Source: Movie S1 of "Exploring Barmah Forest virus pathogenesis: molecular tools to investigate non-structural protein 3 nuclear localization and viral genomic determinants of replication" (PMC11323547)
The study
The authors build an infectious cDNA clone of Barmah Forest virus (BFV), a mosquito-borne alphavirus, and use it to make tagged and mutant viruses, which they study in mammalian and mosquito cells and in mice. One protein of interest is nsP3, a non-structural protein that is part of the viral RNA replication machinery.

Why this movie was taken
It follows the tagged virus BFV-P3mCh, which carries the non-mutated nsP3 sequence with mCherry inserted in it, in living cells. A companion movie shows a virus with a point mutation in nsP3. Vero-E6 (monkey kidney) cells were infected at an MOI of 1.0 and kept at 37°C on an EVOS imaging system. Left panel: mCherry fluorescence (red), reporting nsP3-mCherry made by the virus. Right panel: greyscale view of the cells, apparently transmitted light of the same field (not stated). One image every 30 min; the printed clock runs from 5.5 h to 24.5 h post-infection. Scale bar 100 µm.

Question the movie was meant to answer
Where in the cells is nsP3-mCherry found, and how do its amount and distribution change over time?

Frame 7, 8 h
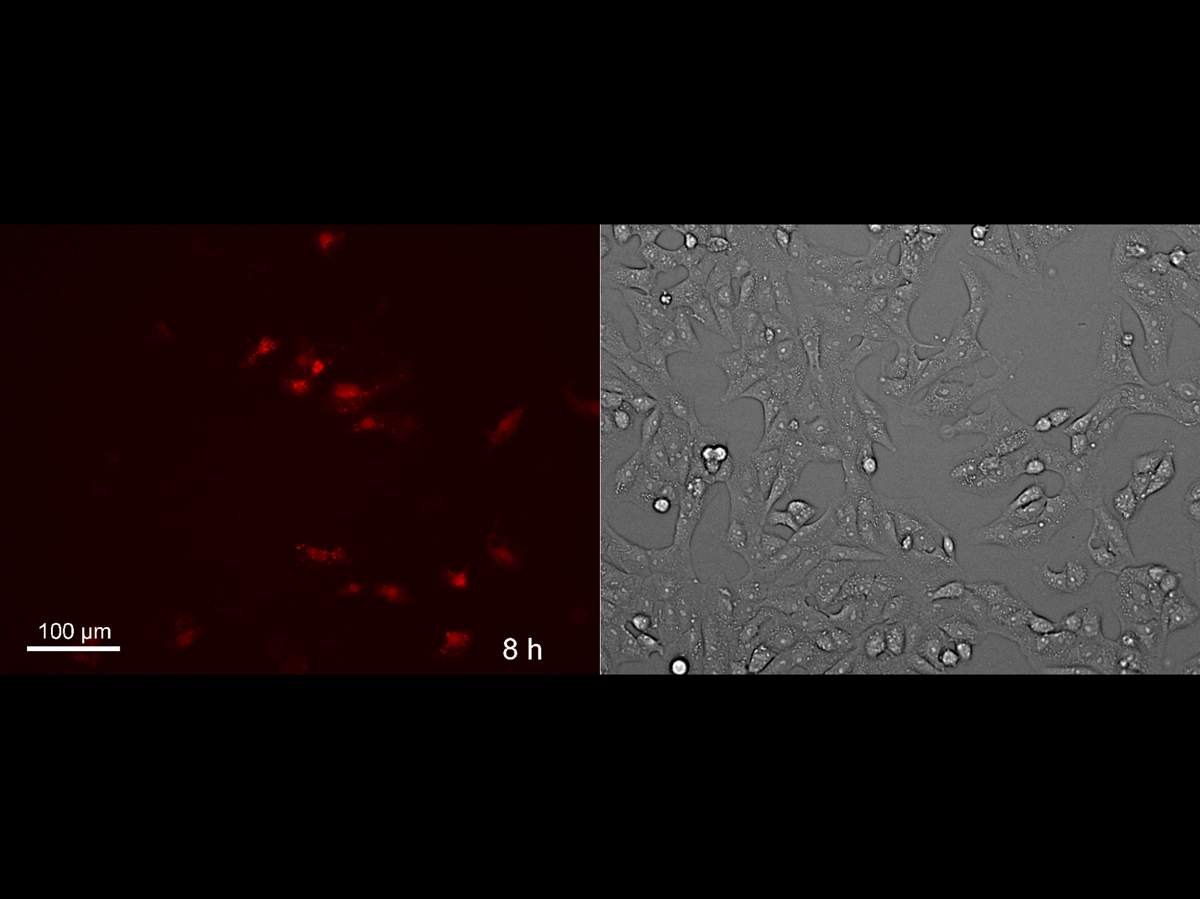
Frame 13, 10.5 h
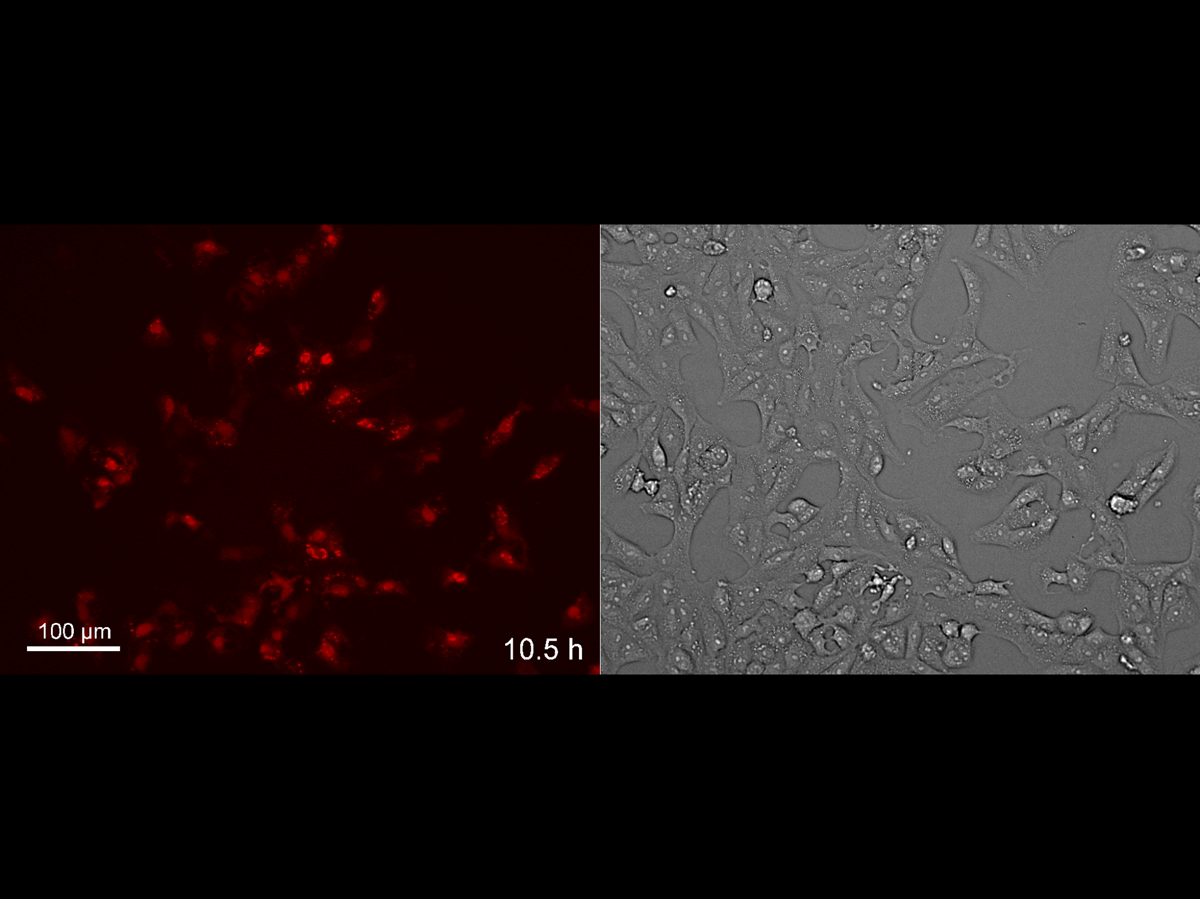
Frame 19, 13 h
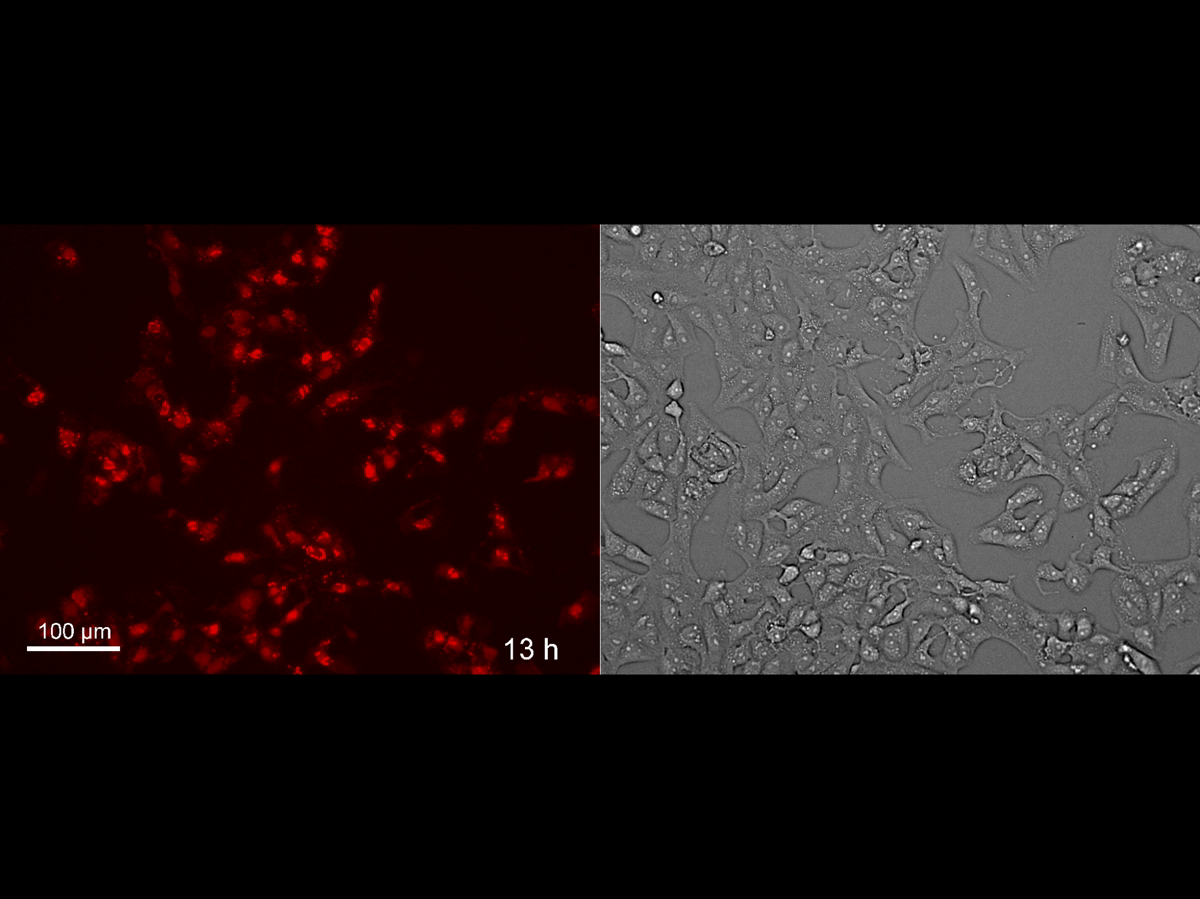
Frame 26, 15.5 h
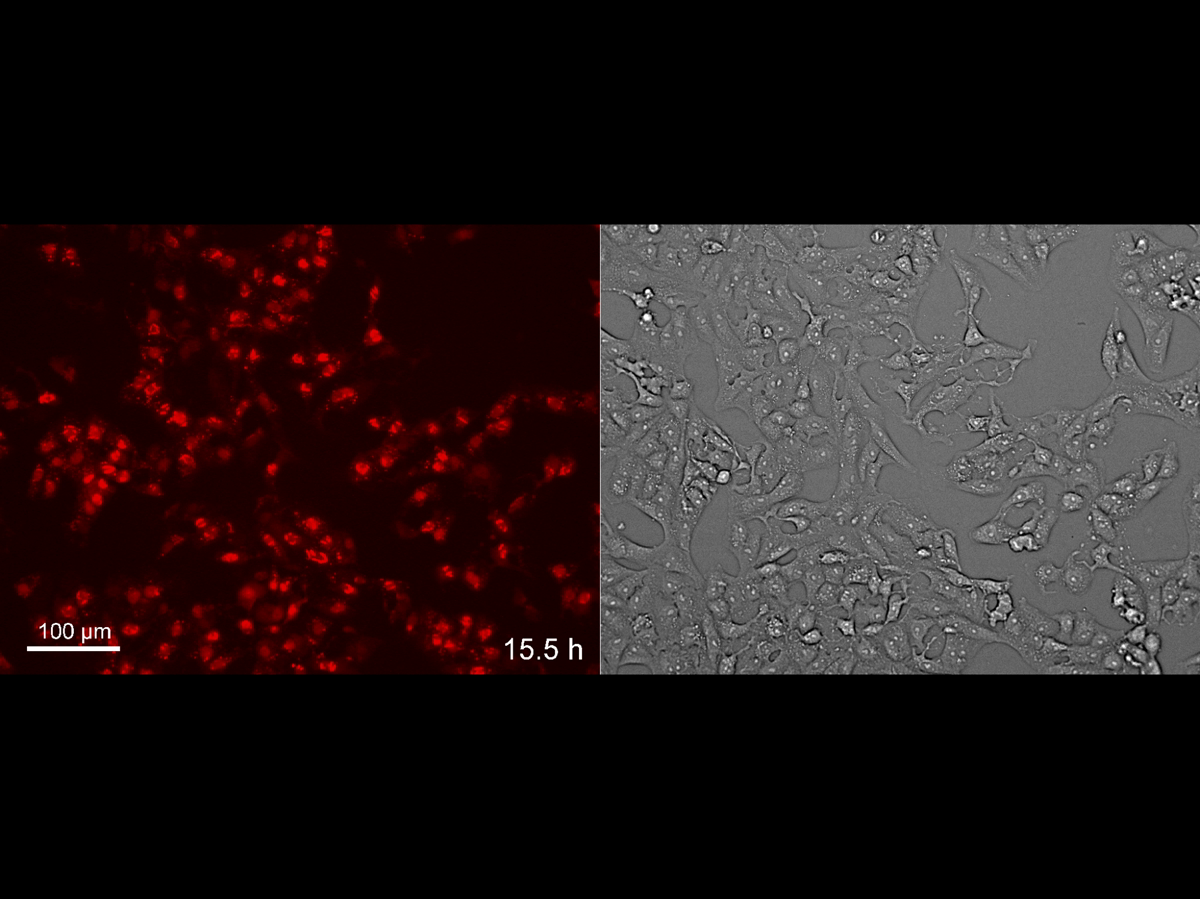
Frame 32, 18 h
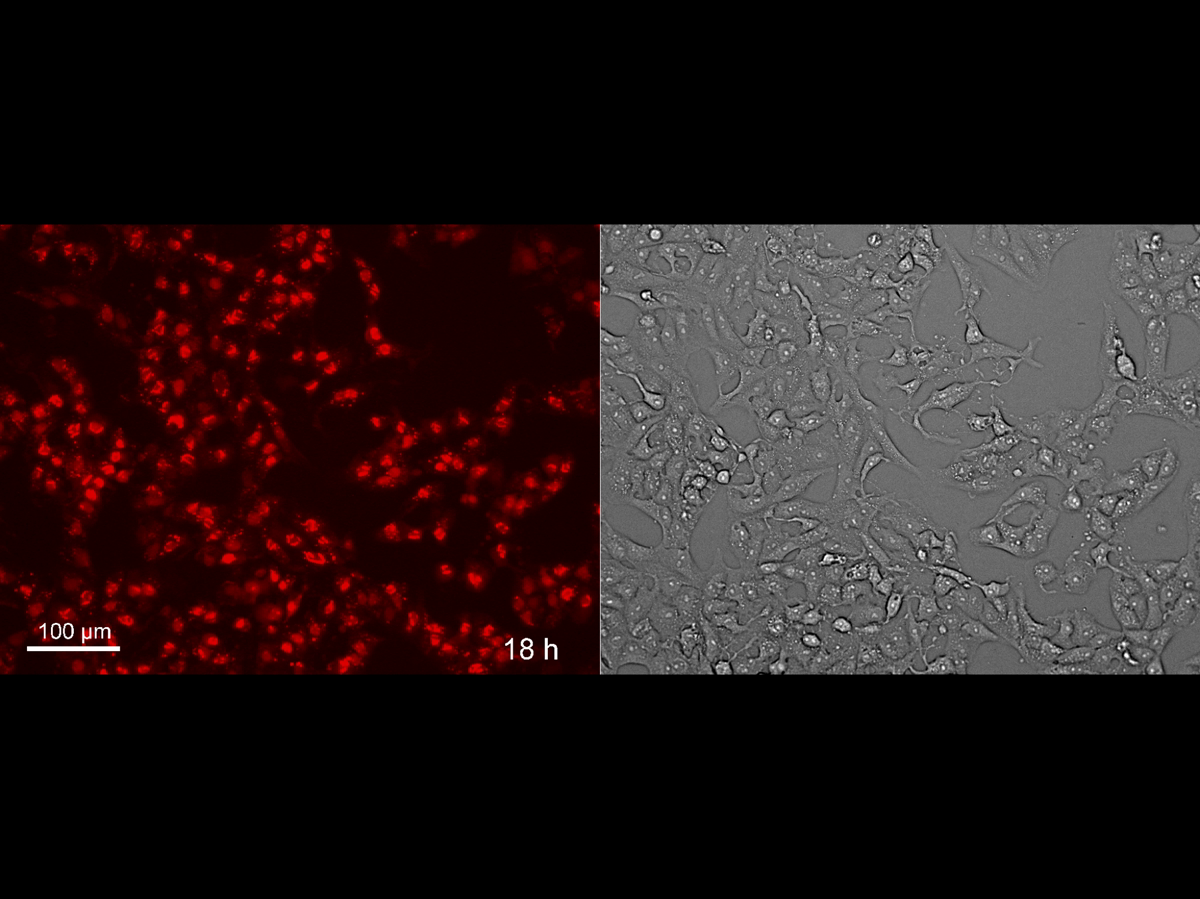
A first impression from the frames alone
NsP3 fills the nucleus before it condenses there, while cytoplasmic spots form separately. Several cells pass from whole-cell haze to cytoplasmic spots plus a filled nucleus within 1 to 1.5 h, and nuclear condensation comes later. The order suggests import, then a second step that may need a concentration threshold or a nuclear partner. The delay varies: some nuclei restructure within about 2 h while others stay filled for many hours, so cell state or total nsP3 may set it. Spots in the cytoplasm appear before nuclear condensation, so the two assemblies probably have different thresholds or partners.

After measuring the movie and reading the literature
Viral protein fills nuclei first, then clumps there
In monkey kidney cells infected with Barmah Forest virus, a tagged viral protein first fills the nucleus evenly and then, typically two to three hours later, becomes patchy there, even in cells whose measured nuclear brightness has hardly changed.

What cannot be tested comes first. There is one wild-type movie, no nuclear marker, no optical sectioning and no untagged control, so this is an account of order in one field of Vero-E6 cells, not of mechanism.

Barmah Forest virus nsP3 is unusual in entering mammalian nuclei. The first reader saw haze, then cytoplasmic spots with a filled nucleus, then condensation in the nucleus. Galleries show this: nuclei fill about half an hour after signal appears and later become patchy. Of 120 scorable tracks, 90 went smooth to textured, median 3 h after filling; 30 did not. Nine of 48 frames are duplicates and the display clips.

Brighter nuclei could merely reveal more detail, so I compared each cell with itself at the same brightness, unclipped. Texture rose in 17 of 18 cells (0.073 to 0.118), including 11 of 12 that had not shrunk by more than 10%. The mutant lacking the import signal, measured the same way, rose in 59 of 116, as chance would give. The second step is therefore not just brightness or shrinkage, though only 18 of 131 tracks could be paired.

Two parts of the claim weaken. Spots precede nuclear texture in 68 of 97 cells at high contrast, but only 38 of 109 at low contrast, against 34 nucleus-first. Nuclei said to stay filled are mostly at the display ceiling, where structure is lost. Spots do form without nuclear nsP3 in the mutant, but separate thresholds are not shown.

The proposed threshold test came out against a sharp threshold: onset intensity was no narrower than shuffled delays and rose with filling rate, and fast cells did not condense sooner. Clipping biases this; capped fits favour concentration and time together, with wide intervals. Slow assembly after import is my inference. A later partner, changed cell state, or the tag could also explain it; a CHIKV nsP3 makes rods with one tag and not another.

The paper reports nuclear and focal cytoplasmic nsP3 but no order in the passages read. Its 24 h confocal images show nuclear patches in Vero and rods in MEF, yet mostly even nuclei in BHK-21, so the second step may depend on cell type. Nearest other work describes transfected BFV nsP3 as granular in cytoplasm and diffuse in nucleus; helical nsP3 scaffolds are known.

New: the order, delay and brightness-independent rise in single live cells. Confocal, unclipped imaging of untagged nsP3 at 6-16 h would decide the rest.

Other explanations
1) Sharp concentration threshold. For: hazard rises from 0.011/frame at N 30-50 to 0.18 at N 100-115; positive capped N coefficients. Against: texture rises at constant brightness in 17 of 18 cells; rate slopes. Nucleation at a threshold then slow growth to visible size remains open. Sharp form 0.1.
2) Cytopathic shrinkage reshapes the nucleus and nsP3 passively follows. For: median bright area falls 118 to 77 px. Against: texture rose in 11 of 12 paired cells whose area did not fall by more than 10%, and texture change did not track area change (rho 0.24, p=0.35). The area is of bright signal, not of a marked nucleus, so chromatin change without shrinkage is untested. 0.15.
3) Cytoplasmic granules above or below the nucleus. For: widefield; the mutant also gives peaks at blob centres. Against: mutant texture does not rise with time; confocal shows intranuclear patches. 0.15.
4) Display, focus or compression. Clipping hides texture in the brightest nuclei, explaining much of the 'never condense' class, and can under-read the mean of partly clipped nuclei; the paired test uses unclipped cores only. A general focus or compression drift is not seen in the mutant movie, but focus in this movie was not measured. 0.05.
5) Tag effect. CHIKV SNAP-nsP3 made cytoplasmic rods, ZsGreen-nsP3 did not. Untested here; 0.3 that the tag is needed for the nuclear patches.
6) Separate partners or thresholds for cytoplasmic and nuclear assemblies. Seen: spots form without nuclear nsP3 in the mutant; round spots beside rods in MEF. Different thresholds are not shown, since the order depends on the criterion.

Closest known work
Nearest opened: PMC11323547 (source; passages and figures): same virus, nuclear nsP3 and 24 h nuclear patches/rods. Left as new: the order and timing in single live cells, and patchiness rising at constant brightness.
PMC7905232 (opened, passages): transfected BFV nsP3 cytoplasmic granular and/or nuclear diffuse, exclusively nuclear without G3BP, predicted NLS; no kinetics or nuclear condensation in the passages read.
PMC6069192 (opened, passages): CHIKV nsP3 cytoplasmic granules followed live for 16 h; tag-dependent rods; not nuclear.
PMC13285845 (opened, passages; review): nsP3 forms helical scaffolds in replication complexes and condensates, AUD drives oligomerisation; nothing on nuclear nsP3 assembly in the passages returned.
PMC11281442 (opened, word search only): RRV nsP3-mCherry; no nuclear or live-localisation passage matched.
PMC11405681 (tubular scaffolds): could not be opened.
PMC8924372 (abstract only): HCMV UL112-113 phase-separates in the nucleus, a general precedent.

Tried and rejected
Measurements against the reading: (a) onset intensity no narrower than shuffled delays, 78% of shuffles as narrow or narrower; (b) 30 of 120 tracks never textured, a few truly smooth; (c) spots-first vanishes at low contrast, 38/34/37; (d) 1 of 18 paired cells went down and only 10 of 18 rose by more than 1.3-fold; (e) the mutant shows centre peaks too, so single peaks cannot be called nuclear; (f) in the mutant, texture change falls with area growth (rho -0.25, p=0.007), so area can affect the measure; in wild type it did not (rho 0.24, p=0.35); (g) the N coefficient changes sign with the intensity cap; (h) about 14-16% of nuclei at N 30-110 are already textured within 2 h; (i) BHK-21 nuclei look mostly even at 24 h.
Rejected: narrow onset intensity as proof of threshold; a separate non-condensing class; 51/51 as independent evidence of order; 49/51 as evidence that spots lead.

